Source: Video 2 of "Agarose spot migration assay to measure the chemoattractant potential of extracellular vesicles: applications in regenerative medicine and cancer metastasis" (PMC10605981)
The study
The authors adapt an agarose spot assay to test how cells respond to extracellular vesicles (EVs) held in one place. Small agarose drops mixed with EVs or with buffer (PBS) are set on a fibronectin-coated well, and cells are then seeded around them.

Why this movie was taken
It is one of three time lapses of human umbilical vein endothelial cells (HUVEC), with spots containing PBS, a half EV dose or a full EV dose. This one is the half dose: EVs from 40,000 immortalized Wharton's jelly mesenchymal stromal cells. It is a single greyscale view with no fluorescent marker described. Each image is a 7 × 7 mosaic (×20 objective) placed at the spot's border; tile seams are visible. The methods give one image every 30 min for 12 h, at 37 °C. No clock, label or scale bar is visible in the first and last frames.

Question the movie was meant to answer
How do HUVEC near the spot's border, and those farther away, move over time when the spot contains the half EV dose?

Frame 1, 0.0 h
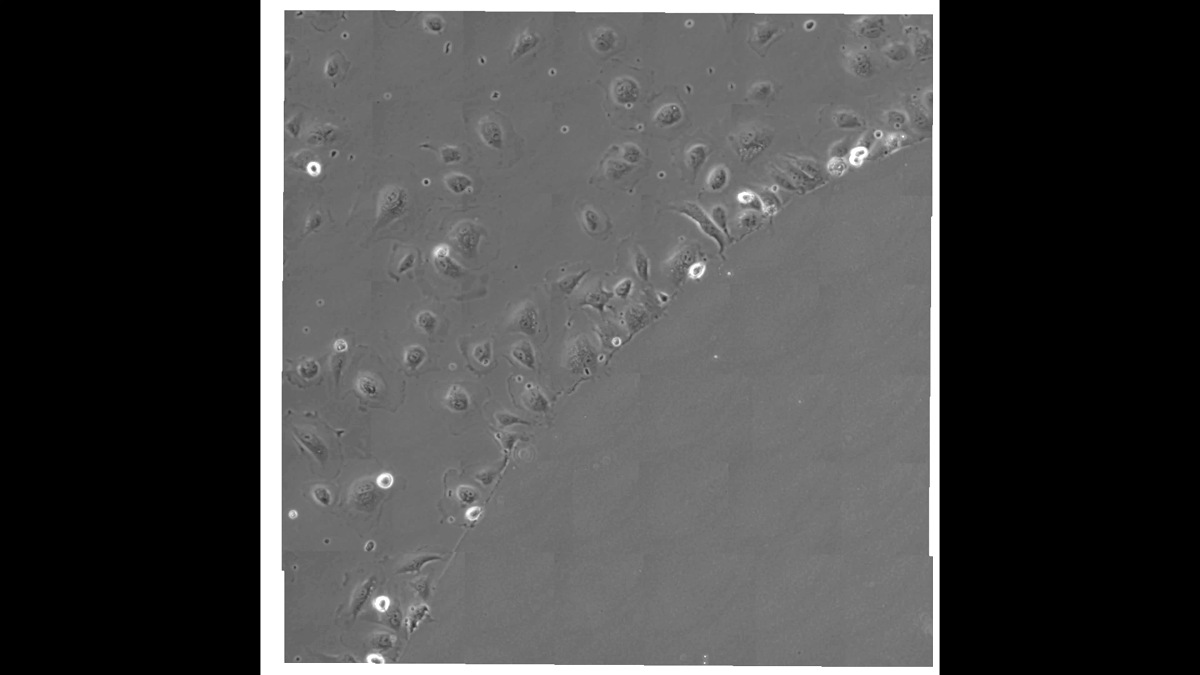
Human umbilical vein endothelial cells have settled on fibronectin around an agarose spot loaded with the half dose of mesenchymal stromal cell EVs. Endothelial cells grip fibronectin through integrins and crawl by pushing out actin-rich lamellipodia, pulling the body forward and releasing the rear. Agarose itself offers little to grip, so cells entering the spot would probably have to squeeze beneath the gel along the coated floor. The experiment asks whether EV cargo held in, or leaking from, the gel biases this crawling toward and under the spot, and whether distant cells sense it too.

At the start the cells are already attached and spread: many have a thick nuclear region ringed by a thin, ruffled lamella, the fan of a motile cell. They are sparse and mostly separate, so contacts should constrain them little. Near the border they are more crowded, and several are elongated, some along the rim and others pointing at it; this may reflect early attraction, guidance by the physical edge or uneven seeding. A few round, phase-bright cells are loosely attached, dividing or dying, which one frame cannot resolve. The spot's interior is still essentially free of cells, so any later entry can be scored as invasion.

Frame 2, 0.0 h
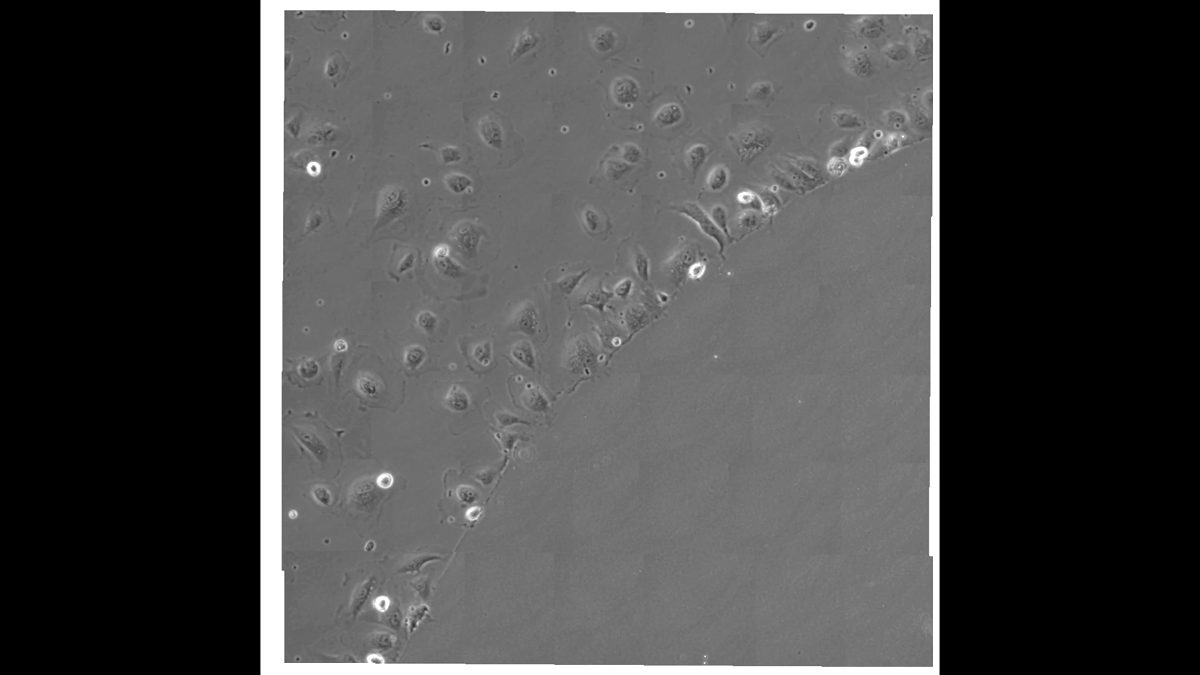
The endothelial cells show no change here: every cell body, ruffled lamella and rounded cell keeps its outline and place, both along the spot's border and farther away, and no cell has entered the spot. Lamellipodia normally extend and retract within minutes, so margins this identical, under the same 0.0 h label, probably mean that the same time point is shown twice rather than that the cells have paused. The stillness therefore says nothing about whether the EVs attract or slow them.

It does fix the starting state: the elongated cells along the rim and the crowding there were present before any movement was recorded, so they cannot be counted as a response seen in this movie. The bright round cells likewise remain undecided between division, death and weak attachment.

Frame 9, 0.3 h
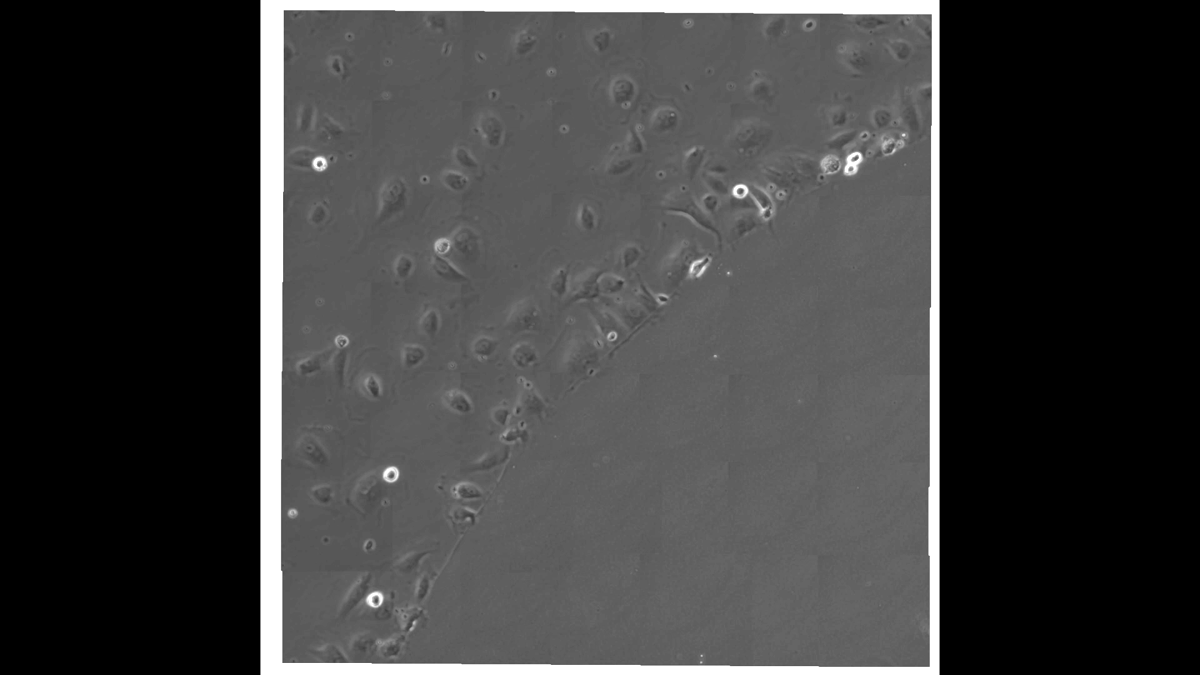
The endothelial cells are now actively remodelling and crawling, but without a shared direction. Beside the spot, one cell has lengthened and shifted along the rim, another has narrowed almost parallel to it, and a third has pulled in the protrusion it held toward the border. Farther out, a disc-shaped cell has become elongated while most neighbours stay near their starting places. This looks like exploratory motility, with Rac-driven protrusion and Rho-driven contraction alternating before any stable front forms. Alignment along the rim could simply be contact guidance by the gel edge.

A round, bright cell at the rim has apparently flattened in place, which favours spreading over death for that cell. Farther along, a bright, irregular cell or cluster is now a touching pair, possibly dividing. The broad lamellae look fainter almost everywhere, probably from a focus or contrast shift rather than collective retraction. No cell has entered the spot, so attraction by the EVs is not yet evident.

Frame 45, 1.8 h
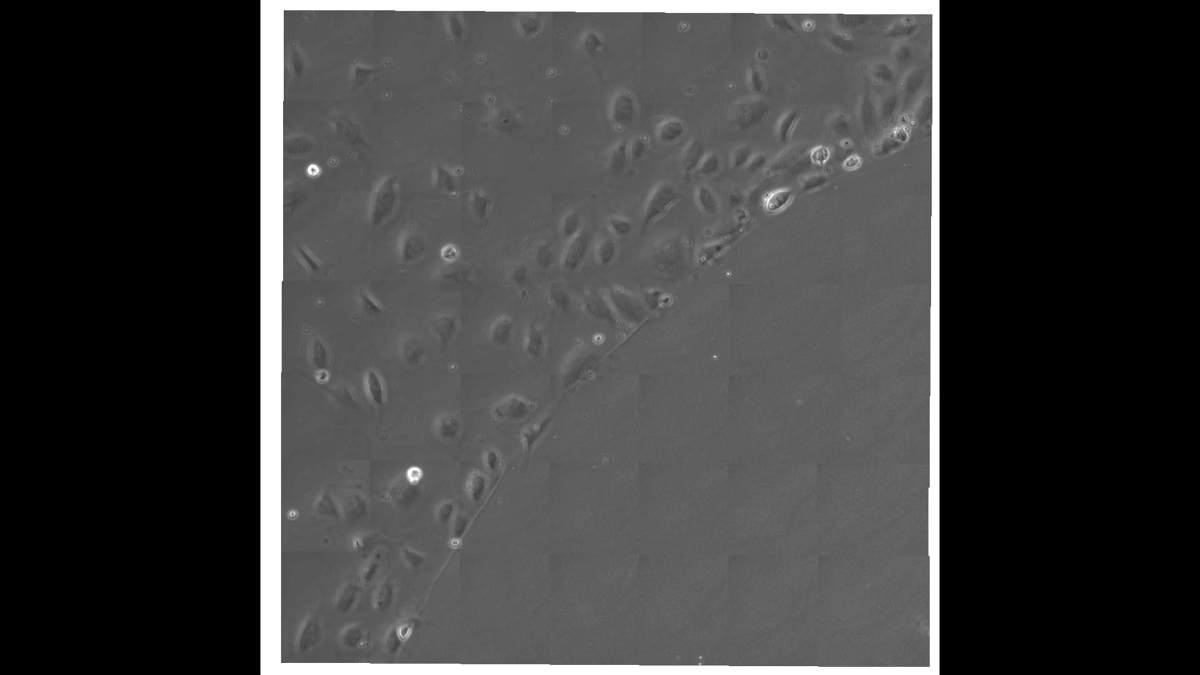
The endothelial cells are crawling and dividing, but their paths still run along the spot's border more than into it. Beside the lower rim, one cell stretches into a spindle flush with the edge, then shortens into an oval, while neighbours shift along the border and leave part of it bare. Higher up, several elongated cells now lie flat against the rim. Contact guidance by the gel edge explains this at least as well as EV attraction, and no cell body has entered the spot.

Away from the rim, a flat cell rounds into a bright doublet and is soon replaced by two flattened cells; similar events near the upper rim also look like mitosis, so local crowding need not mean recruitment. One bright round cell gradually flattens, a late attacher. The touching pair I called possibly dividing leaves one round cell with no clear flat daughters, weakening that reading.

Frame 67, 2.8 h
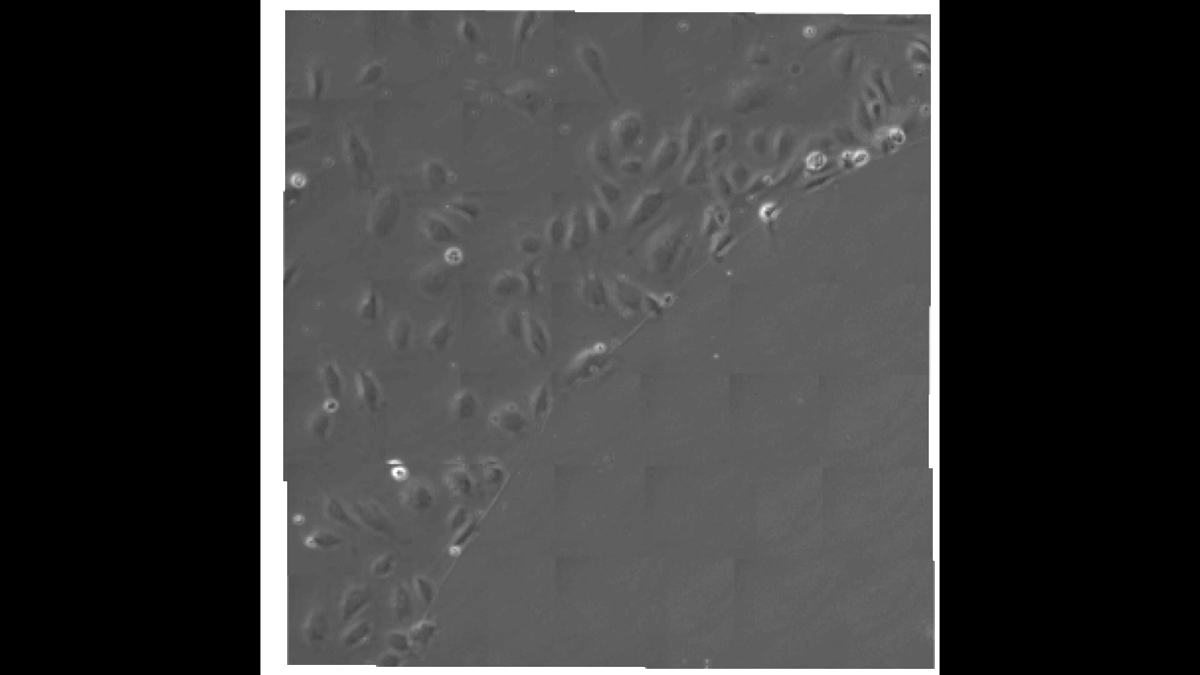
The endothelial cells keep migrating individually, and most that reach the rim turn along it, but at two places cells now begin to cross. At the lower end of the border, a compact, bright cell that sat on the edge becomes ragged, pushes short processes past it by about 2.4 h and ends with its body lying across it. At the upper rim, a bright cell flattens, rounds up again and extends one thin process onto the spot side, with its body still at the rim. Both look like probing of the fibronectin under the gel, though neither cell is wholly inside.

Elsewhere the edge still redirects protrusion. Near the lower rim, a triangular cell sends out a long, thin process, then crosses to the bare stretch of border and settles as a spindle beside it. Another presses flat against the rim, then becomes oval again, while a forked cell becomes compact outside it. Near the upper rim, a cell rounds up brightly and two small cells then occupy its place, probably mitosis. Distant cells elongate and trail tails in varied directions, so a long-range EV response is not evident.

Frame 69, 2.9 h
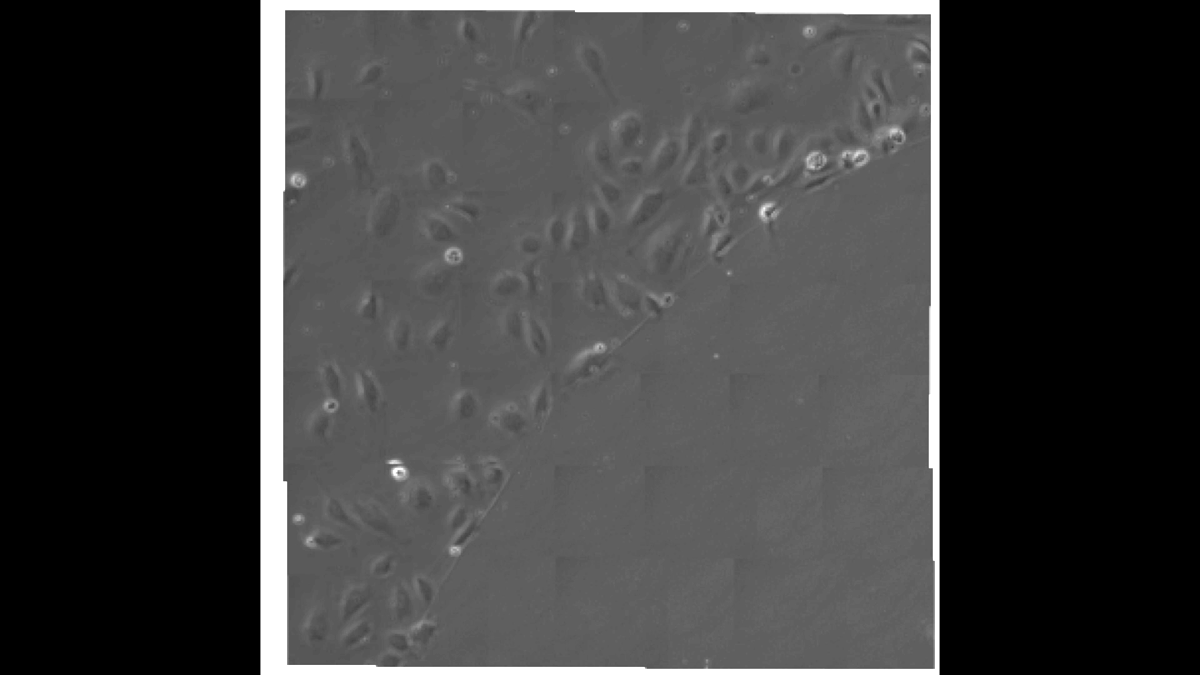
The endothelial cells do not visibly change over this interval: rim spindles, crowded cells behind them, distant tailed cells and bright round cells all keep the same outlines and places. Crawling cells rearrange their lamellipodia within minutes, so such exact stillness across the whole population is one recorded time point held over several movie frames, rather than a shared pause or an EV effect.

For that reason, neither attempt at crossing can be called stable yet; they have simply not been sampled again. At the upper rim, the bright, rounded body still sits outside with its thin process past the border, and at the lower end the ragged cell still lies across the edge. No cell body lies wholly within the spot. Whether these cells are gripping the fibronectin under the gel and will pull themselves in, or are only probing and will retract, remains open.

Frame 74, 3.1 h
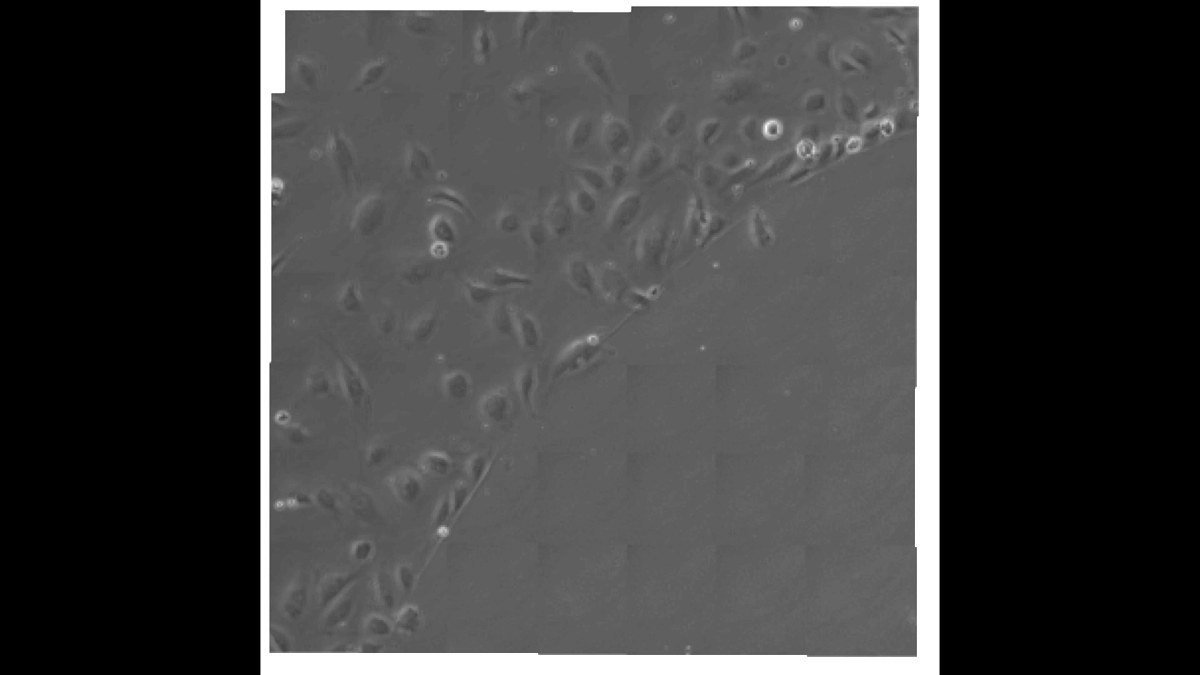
One endothelial cell has entered the spot completely, the first to do so in this view. The bright, rounded cell at the upper rim that had put a thin process past the border now lies wholly on the spot side, about a cell length in, flattened and elongated across the rim. The process was therefore probably a leading protrusion that gripped fibronectin under the gel, then contraction drew the body after it. At the lower end, the ragged cell still lies across the edge, with much of its body now on the spot side. Two crossings at separate places could reflect attraction by EV cargo, but so few cannot exclude chance passage under a loose edge.

Other rim cells still follow the border: at the lower rim one spindle slides along it, and two neighbours narrow beside it. A broad cell at mid-border straddles the rim with a small extension on the spot side. Behind the upper rim, a flat cell has rounded up brightly, probably entering mitosis, while a distant round cell appears to have flattened. Two ovals have become spindles without pointing clearly at the spot.

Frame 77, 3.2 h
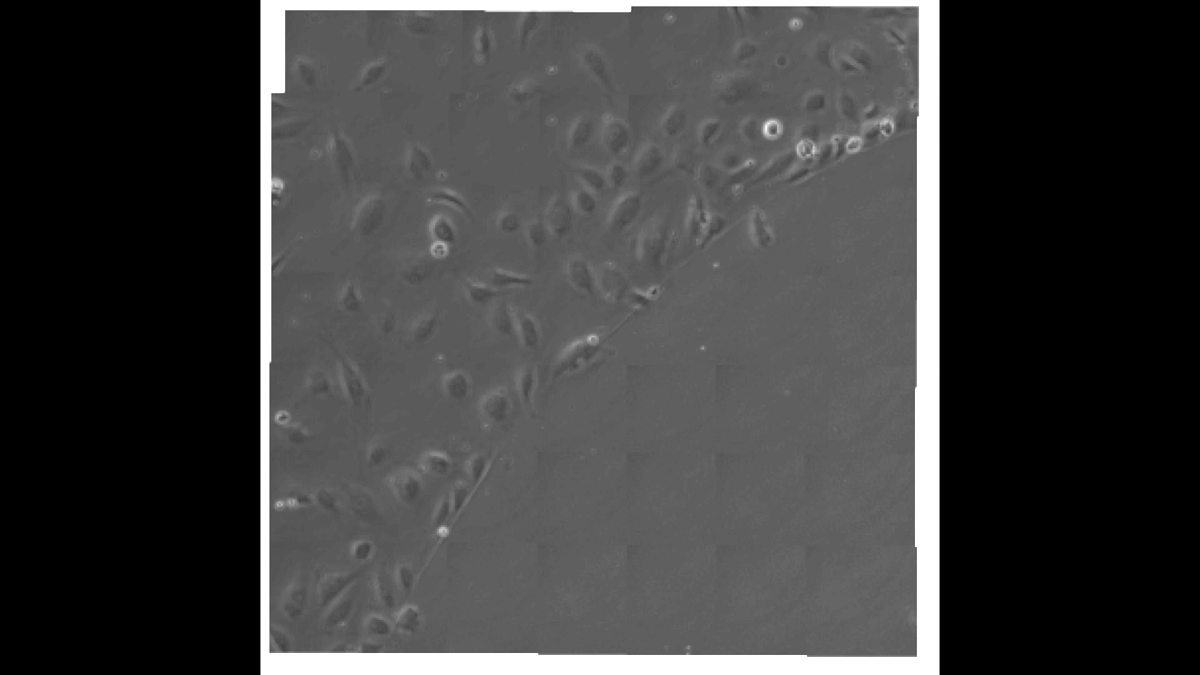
The endothelial cells show no change here: the cell inside the spot, the mid-border cell straddling the rim, the rim spindles and the distant cells all keep their outlines and places. As in the earlier still stretches, this is probably one recorded time point held over several frames, not a pause in crawling.

The stillness therefore cannot show that the first invader has stalled under the gel, or that EV cargo is holding it there. Its next sampled position will tell whether it goes deeper, as attraction predicts, or wanders or turns back, as chance entry would allow. Likewise, the brightly rounded cell behind the upper rim has neither divided nor reflattened, so mitosis remains only probable.

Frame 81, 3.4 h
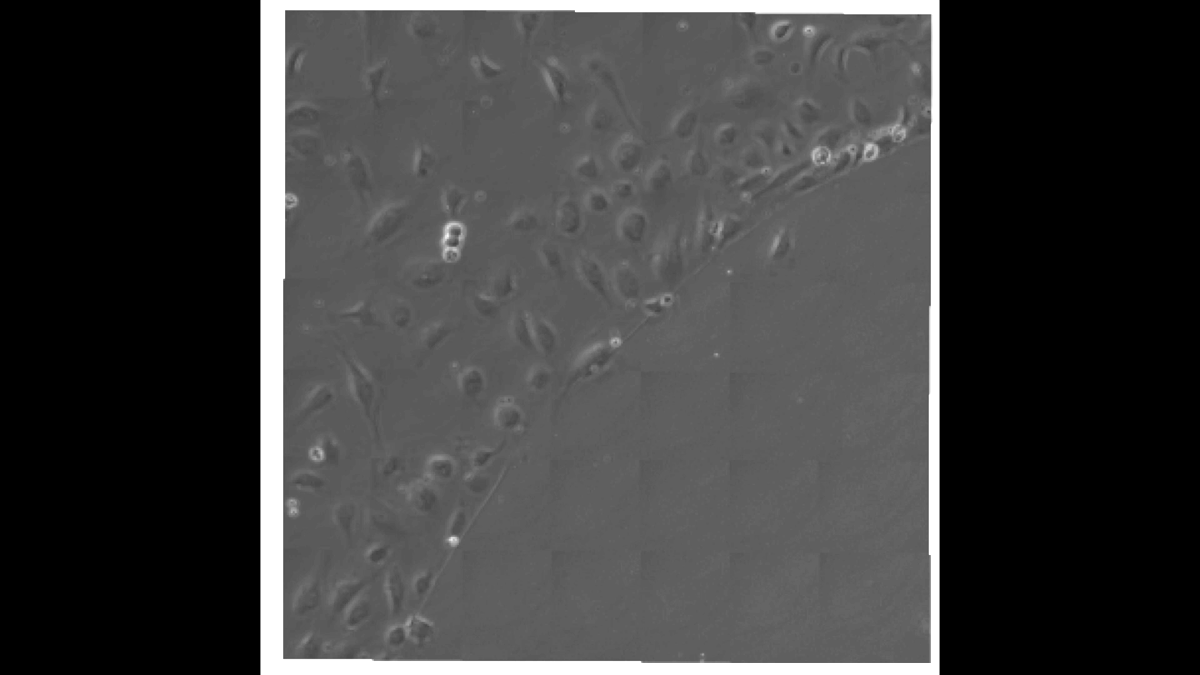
The endothelial cells are dividing and repositioning, with no general drive into the spot. The bright, rounded cell behind the upper rim is now two small, flattening cells, which strongly supports the mitosis I called only probable. Far from the spot, a flat cell has rounded into a bright doublet beside an already round neighbour, probably finishing division within one imaging interval. Cells are therefore proliferating well away from the gel, so these divisions need not reflect EV exposure.

The first invader remains inside but has narrowed and moved only about half a cell length deeper. It is neither turning back nor yet advancing decisively. At the lower end of the border, the ragged cell now has most of its body past the edge, so a second entry is under way there. The cell straddling the mid-border keeps a long, thin tail mostly along the edge, as contact guidance would predict, while the nearby spindle has shortened to an oval. Along the lower rim, the close trio has spread apart: one extends a process up along the border and another has moved away from it.

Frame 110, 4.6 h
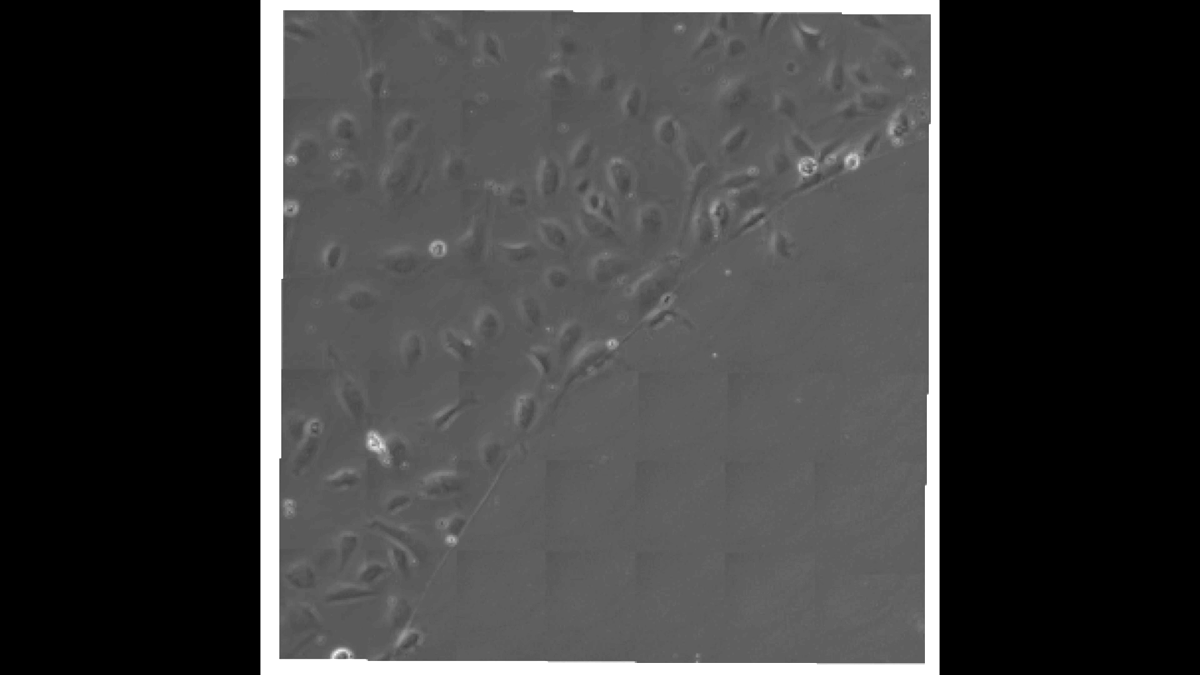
Endothelial cells are probing under the gel at two more places, while the first invader has stayed almost where it was. At mid-border, the small cell beside the bright particle kept to the edge until late in the interval, then spread a curved process onto the spot side, with its body now straddling the rim or just inside. This probably repeats the protrude-then-pull sequence of the first entry. At the lower end, the ragged cell draws in its fringe and becomes a compact wedge just past the edge, without going deeper. The first invader lengthened, rounded and re-extended with little net movement, so it is still active but not climbing an obvious gradient deeper into the spot.

Proliferation continues outside. The distant bright doublet gave two flattened cells, confirming mitosis; its round neighbour persists unchanged, so it is probably poorly attached or dying. A bright pair far from the rim and a rounded cell in the crowd behind it also gave way to flatter cells, probably further divisions. Cells along the lower rim shift and reorient, leaving stretches bare, so general recruitment is still not evident.

